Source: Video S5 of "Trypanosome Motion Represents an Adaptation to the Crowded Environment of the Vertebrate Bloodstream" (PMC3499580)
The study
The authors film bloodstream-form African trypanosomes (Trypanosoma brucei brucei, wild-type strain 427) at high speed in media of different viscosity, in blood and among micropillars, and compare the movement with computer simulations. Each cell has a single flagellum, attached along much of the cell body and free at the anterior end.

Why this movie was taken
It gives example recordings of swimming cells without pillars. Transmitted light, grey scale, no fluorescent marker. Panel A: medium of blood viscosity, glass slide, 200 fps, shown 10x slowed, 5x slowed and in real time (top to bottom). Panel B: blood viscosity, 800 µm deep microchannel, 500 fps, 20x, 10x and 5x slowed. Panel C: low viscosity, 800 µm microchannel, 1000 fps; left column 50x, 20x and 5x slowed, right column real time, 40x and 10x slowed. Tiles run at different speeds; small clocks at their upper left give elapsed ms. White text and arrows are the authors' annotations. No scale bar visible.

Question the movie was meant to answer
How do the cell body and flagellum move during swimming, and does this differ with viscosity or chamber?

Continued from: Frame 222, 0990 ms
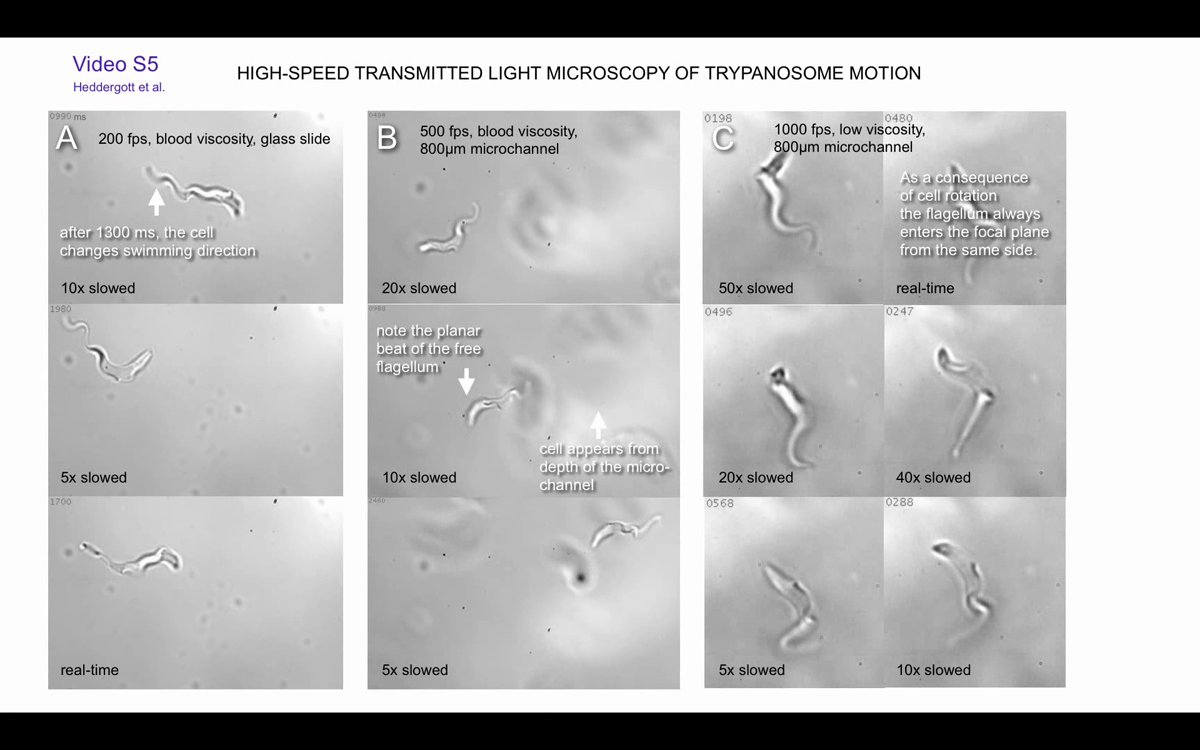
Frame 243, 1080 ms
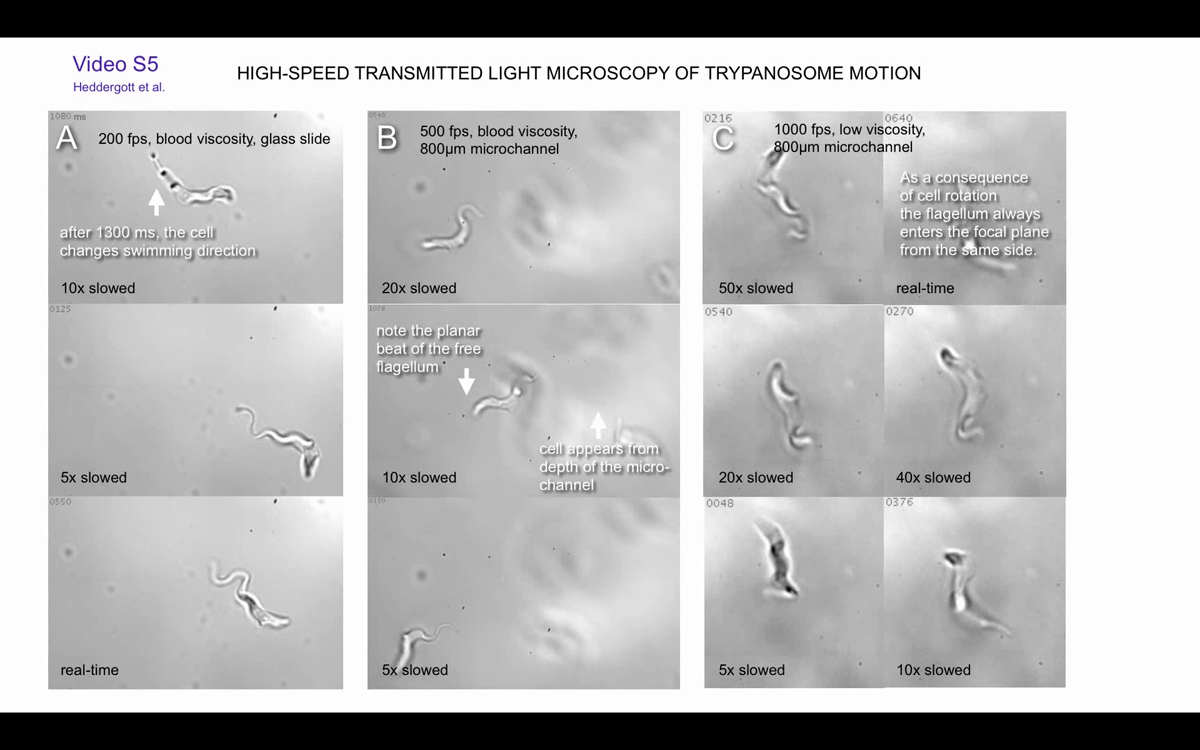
The low-viscosity cell (C) rocks its posterior in depth while its flagellum passes through focus. From 496 to 508 ms the flagellum shortens to a stub and the posterior end stays dark and compact. By 532-540 ms the body is elongated and bent, and the flagellum folds back to one side. This body change takes only about 30 ms, less than one beat, so some of the posterior tipping I tied to slow turning is probably beat-driven rocking passed through the attached flagellum. The turn estimate still holds: the small flagellar fold at 270 ms returns at about 532 ms, and the wavy body at 344 ms recurs at 600 ms, about 255-265 ms apart.

At blood viscosity, A's flagellum changes from an open wave at 990 ms to a straight, beaded line at 1080 ms, just before the deep fold at 1140 ms, as it did at 250-280 ms before the fold of 325-375 ms. Its beat has probably rolled edge-on, although out-of-plane bending could look the same. B's second cell fades out of focus at the end of its clip. The sudden relocations in A and B are clips restarting.

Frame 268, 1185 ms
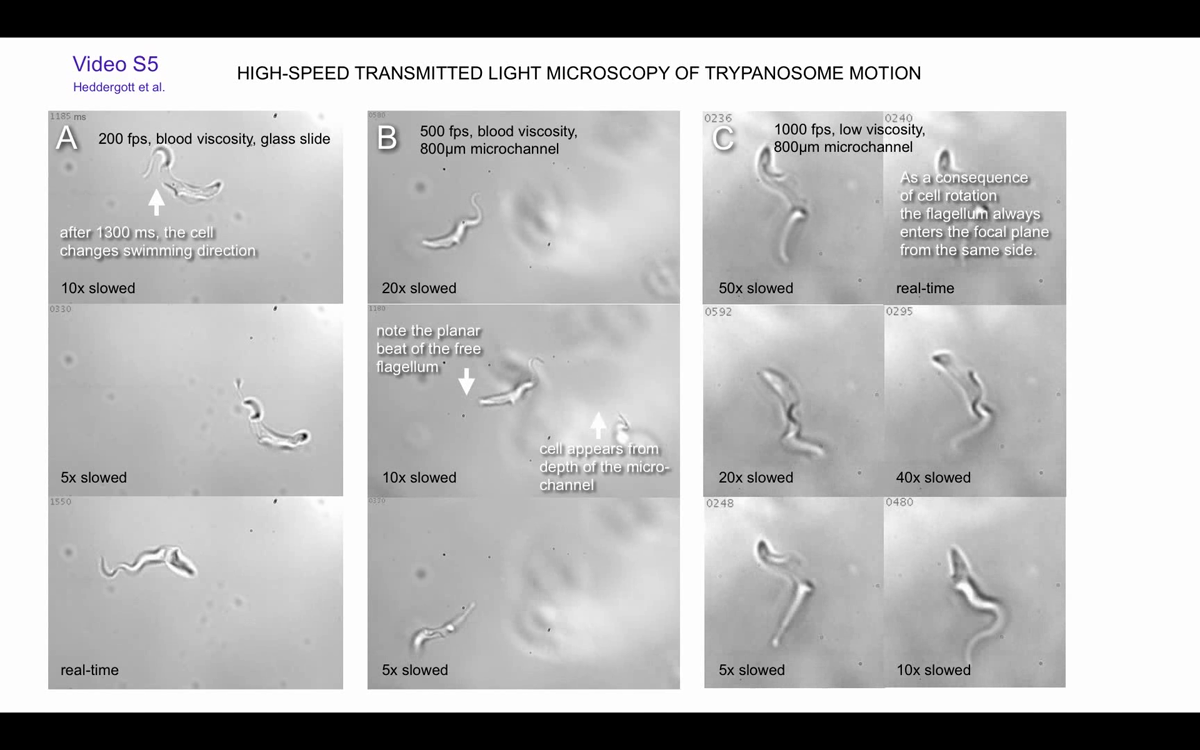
The low-viscosity cell (C) repeats a whole sequence of flagellar poses, stronger support for rotation than single matching views. Its folded flagellum opens toward the opposite side by 287-295 ms. The same fold at 540-548 ms opens that way by 556-562 ms, then sweeps across by 576 ms, much as it did at 298-316 ms one cycle earlier. The offset is about 260 ms. Because this is close to five whole beats, beat phase contributes to the match, so posterior pose is the more independent test. The posterior is arched at 295 ms but straighter at 562 ms, so wobble probably accompanies turning.

At blood viscosity, A's straight, beaded flagellum at 1080 ms becomes an arch with its tip swung over by 1185 ms, and this bend then widens into the arch of 1310 ms, so one bend is moving back from the flagellum into the body. B's first cell also shows a straight, beaded flagellum while advancing, again consistent with a planar beat rolled edge-on.

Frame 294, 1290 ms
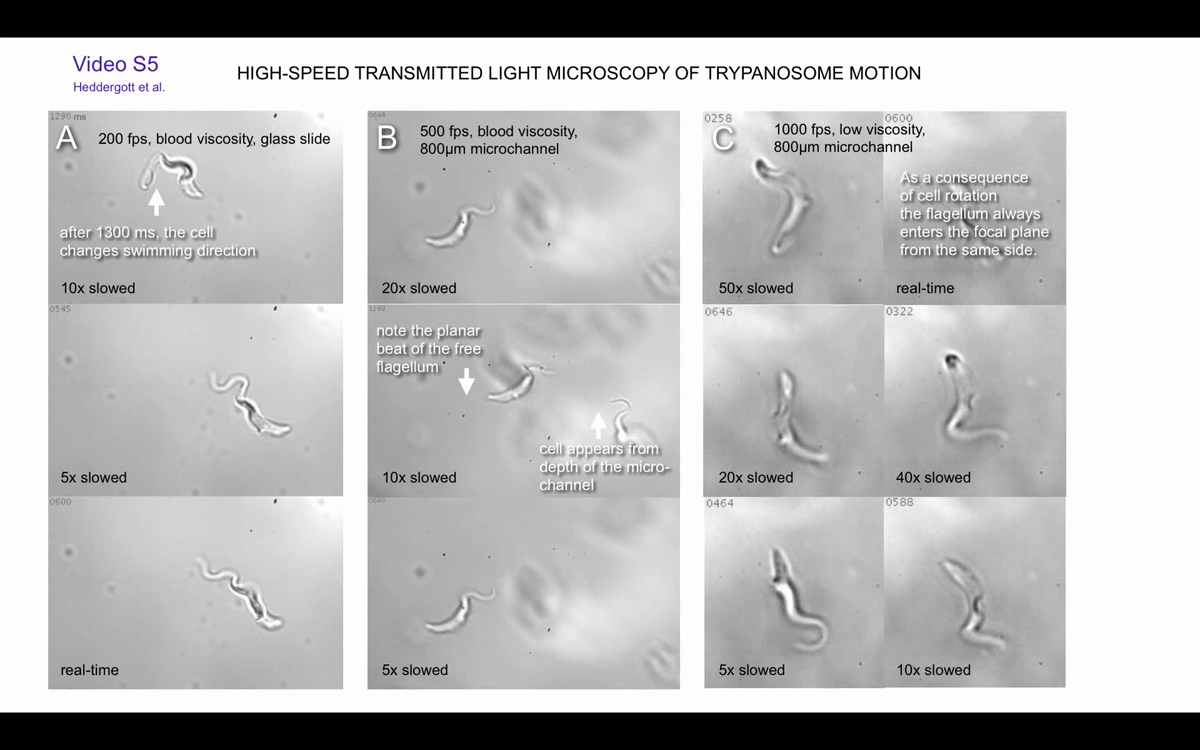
The low-viscosity cell (C) swings its flagellum through depth and brings it back on the same side, the authors' test for rotation. The flagellum shrinks to a bright spot by 610-616 ms and reaches out on the usual side by 628 ms, as it did from 352-360 to 384-392 ms about 260 ms earlier. The sweep at 308-322 ms likewise resembles that at 572-588 ms. The posterior end, however, is dark and compact at 322 ms but pale and pointed at 588 ms, so turning probably includes wobble, and a repeating out-of-plane swing remains possible.

At blood viscosity, A's cell carries its arch from the flagellum into the body: at 1185 ms the body trails nearly straight, whereas by 1290 ms its anterior is bent and the posterior has swung steeper. The arch persists between these times, so this is one sustained bend that reorients the body. B's second cell, replayed here at half that speed, enters focus flagellum first, with its tip hooked and its posterior still blurred, as expected of a cell rising through the focal plane.

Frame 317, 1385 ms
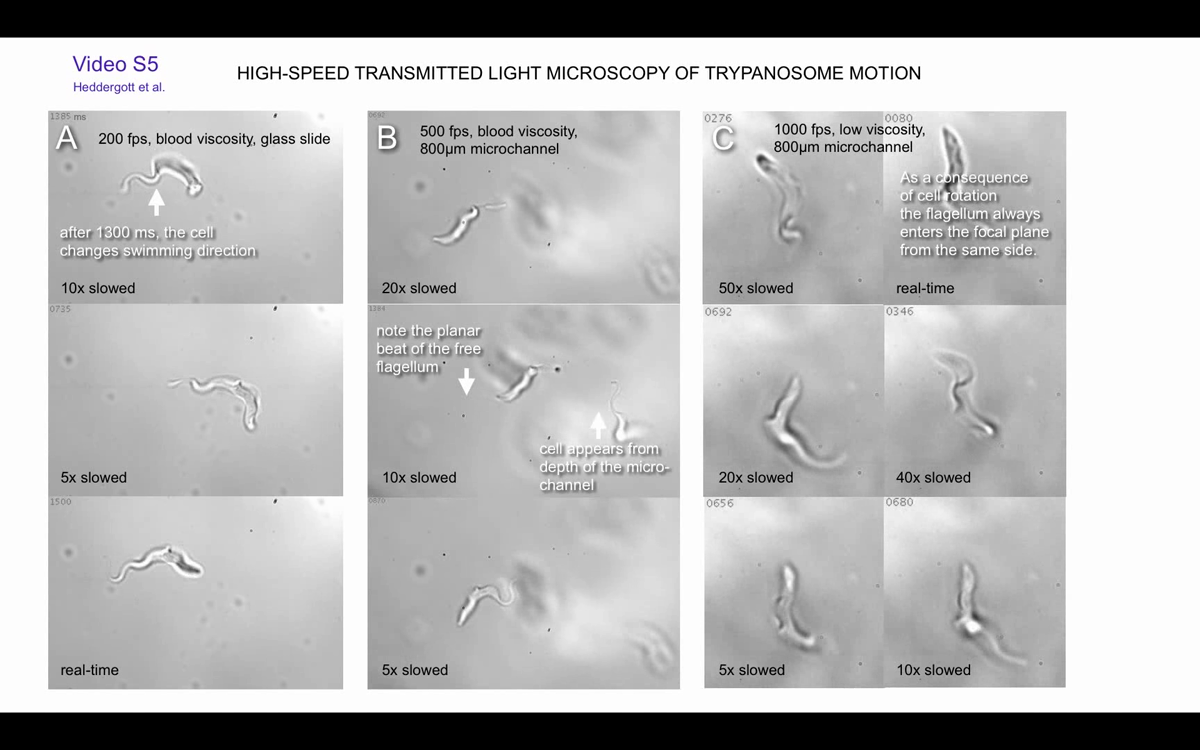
The low-viscosity cell (C) takes its flagellum out of focus and returns it to the same side within about one beat, so same-side re-entry alone cannot measure rotation. The flagellum extends to the usual side at 646 ms, shrinks to a bright stub at 662-668 ms and reaches out again by 676-692 ms. The previous stub was at 610-616 ms, about 50 ms earlier. Yet beat phase cannot be the whole explanation: across the recording, whole-cell poses match best about five beats apart (262 ms) and less well four or six beats apart, as expected if a turn takes about five beats. A nonplanar beat may lift the flagellum through depth each cycle, with rotation superimposed. Between 322 and 346 ms the posterior again broadens from its dark, compact end.

At blood viscosity, A's cell relaxes its arch from the tip: by 1385 ms the free flagellum is wavy and leading while the body is still bent. At 1500 ms the whole cell is straighter, supporting steering by a transient bend. B's second cell extends its hooked flagellum.

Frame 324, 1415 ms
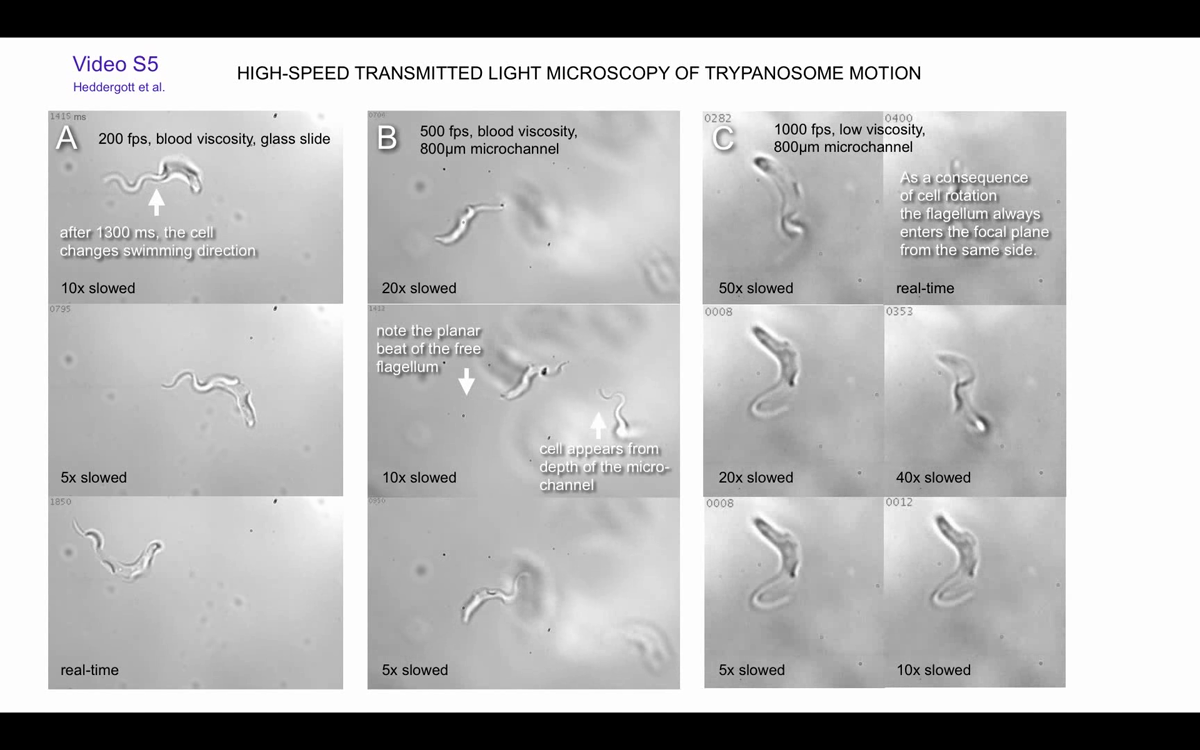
The low-viscosity cell (C) starts a bend at its flagellar tip within milliseconds, yet all this beating carries it forward only slowly. Between 4 and 12 ms the open curve of the free flagellum closes into a narrow fold while the posterior barely changes pose, again showing that the tip bends faster than the body responds. Comparing 8 with 698 ms, the cell has advanced toward its flagellar end by about half its length, over about 13 beats. With almost no inertia the cell cannot coast, and rocking probably spends part of each beat without propulsion, though drift could affect this distance.

At blood viscosity, A's flagellum regains several waves by 1415 ms while the body remains arched. Part of it defocuses at 1650-1750 ms, then rises by 1850 ms above a U-shaped body. The same sequence ran at 250-400 and 1050-1165 ms, so it is probably the cell's slow roll coming round again rather than new steering. In B, the second cell's extended flagellum hooks again within about 30 ms.

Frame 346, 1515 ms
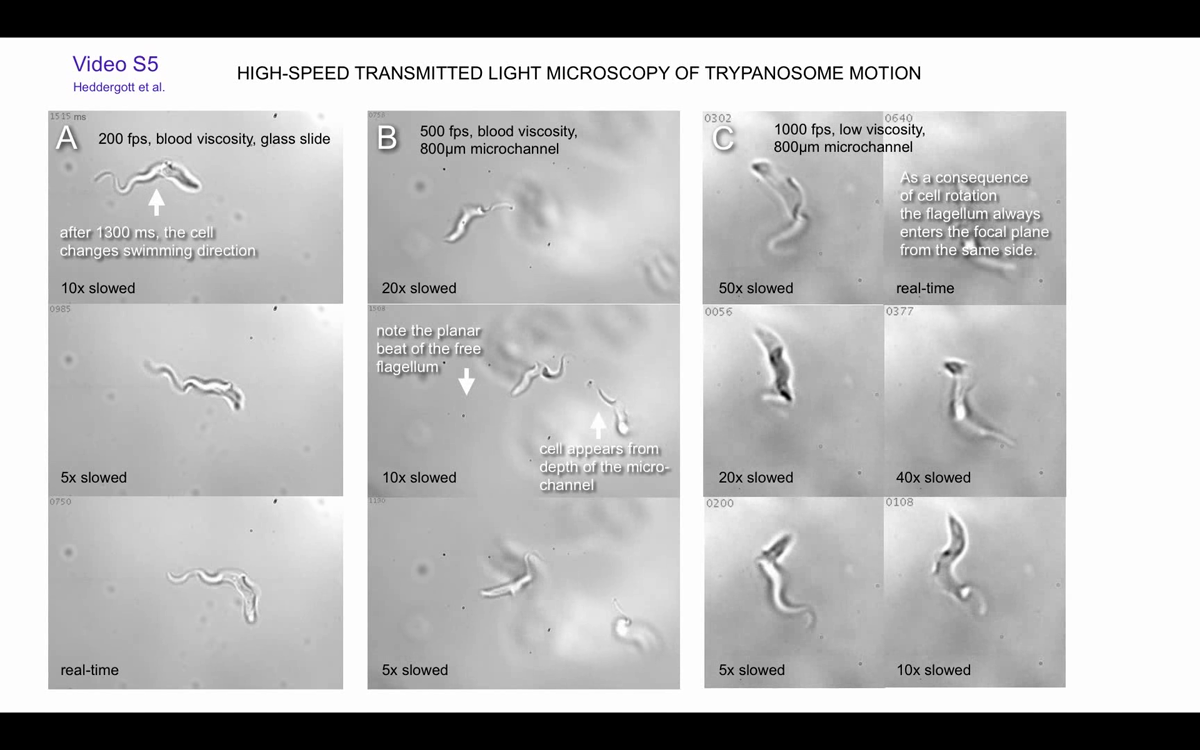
The low-viscosity cell (C) shows a fast flagellar beat over a slower reorientation of its body. Between 8 and 32 ms the looped free flagellum opens and a sharp kink forms where it meets the body. The flagellum then shortens to a stub by about 40-60 ms, so the beat probably carries it into depth as the bend enters the stiffer, attached part. It extends to the usual side at 72-88 ms and again at 128 ms, consistent with the 50 ms beat. Meanwhile the posterior shortens progressively from about 60 to 200 ms, when it is small and steeply tilted. Because this spans nearly three beats, it cannot all be the beat-driven rocking I proposed; turning or a slow tilt probably contributes, and these views cannot separate the two.

At blood viscosity, A's posterior hangs at an angle at 750-795 ms but lies nearly in line behind the wavy flagellum by 985 ms. The same change ran between 140 and 215 ms, so it probably shows the curved body rolling to a new view rather than the posterior catching up with a new heading. A's body arch also opens further by 1515 ms.

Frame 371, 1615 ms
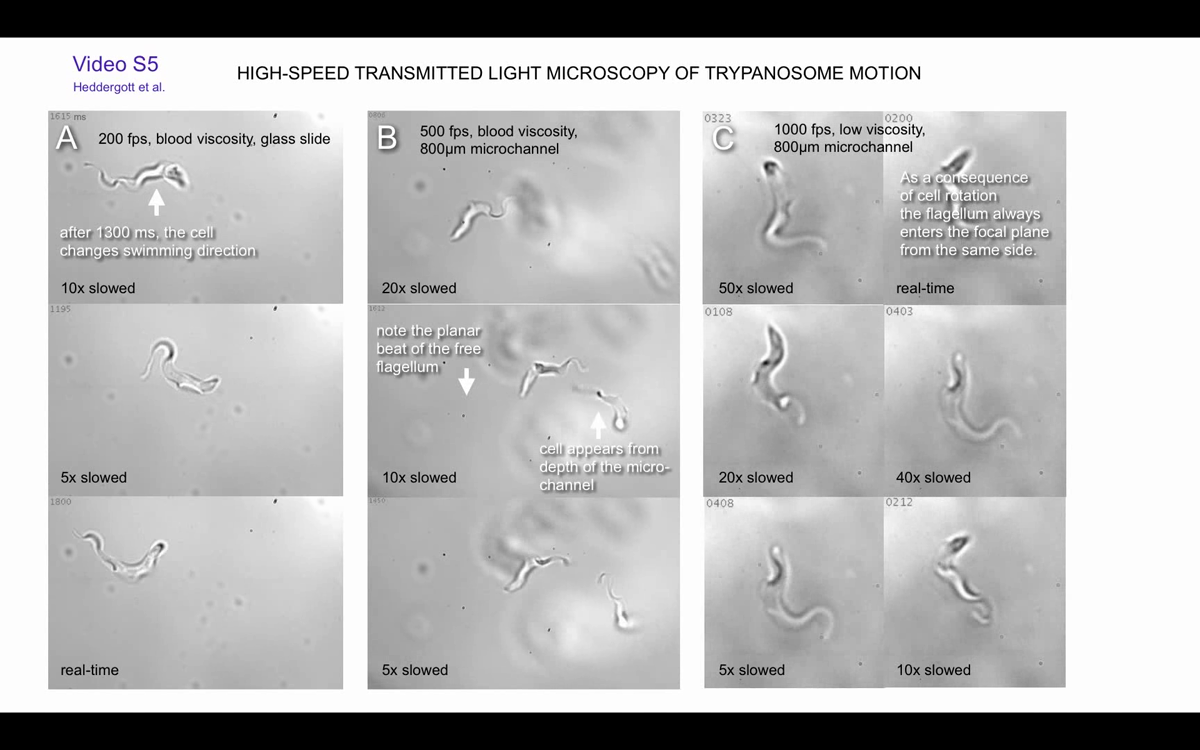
The low-viscosity cell (C) reaches its flagellum out in similar poses, but the next bend forms in different planes. From 66 to 82 ms the flagellum extends to the usual side. Its tip then ends in a growing bright spot by 96 ms, as if bending along the optical axis, and is curled by 108 ms. After a similar extension at 386-390 ms, the tip instead curves mostly within the focal plane by 397-403 ms, as it did at 142-163 ms. A beat plane that turns with the cell would explain this, partly independently of beat timing, although a varying nonplanar beat could too. The posterior changes from dark and compact to pale and slender between 377 and 397 ms, under half a beat, again favouring beat-driven rocking for fast changes.

At blood viscosity, A's posterior foreshortens by 1615 ms behind a wavy, leading flagellum, probably tipping in depth. B's second cell sharpens from a blurred, compact form into a slender body with an extended flagellum, consistent with rising into focus.

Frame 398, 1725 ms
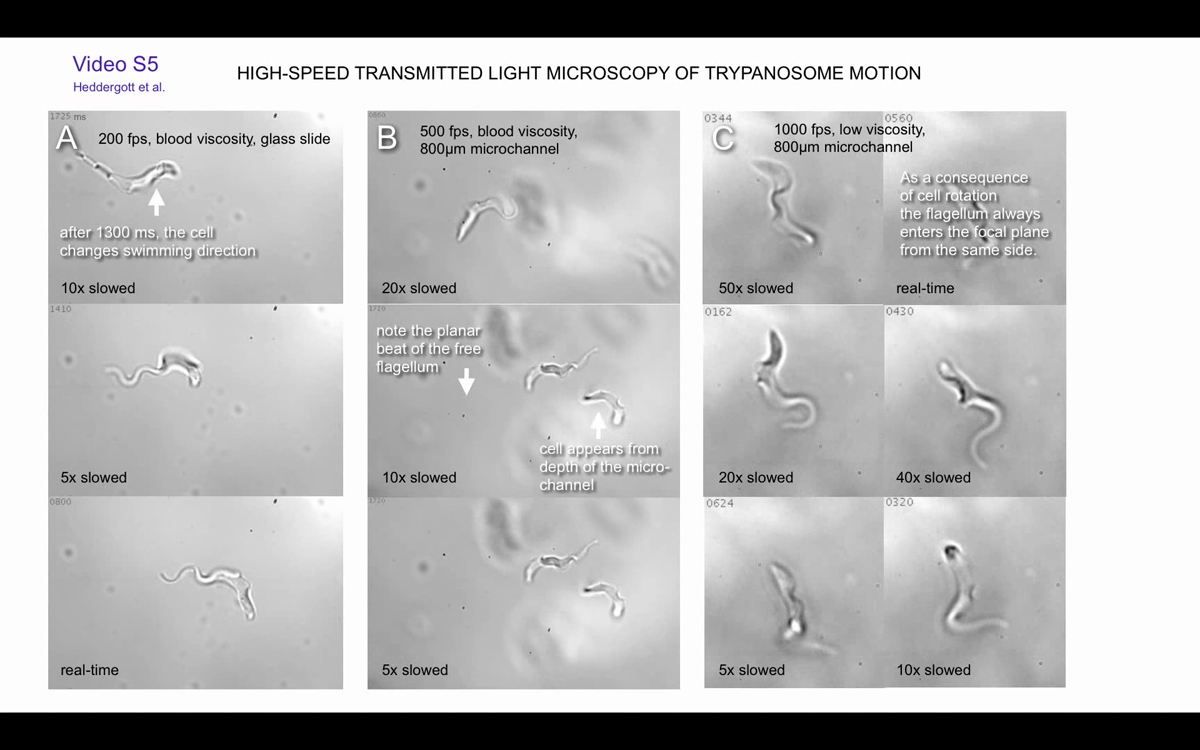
The low-viscosity cell (C) sends a bend from its flagellar tip to its body within about 25 ms, and the body responds as the bend arrives. The tip begins to curl at 407-412 ms and is hooked by 417 ms. By 430 ms that curve lies next to the body while the tip extends anew, and the posterior has tilted sideways with a sharp kink where the flagellum meets it. The attached flagellum probably transmits axonemal bending to the flexible body, though hydrodynamic counter-movement could contribute. At 108-124 ms, a bright spot lies progressively farther from the tip as the flagellum beyond it straightens, suggesting a bend along the optical axis travelling bodyward. Both in-plane and out-of-plane bends thus seem to run tip to base.

At blood viscosity, A's wavy flagellum becomes straight and beaded by 1725 ms, then rises above the U-shaped body by 1800 ms. The same edge-on view preceded the same U at about 265 and 1080 ms. Its return at roughly regular intervals fits a planar beat carried round with the rolling cell, and argues against the view itself being the start of a steering stroke.

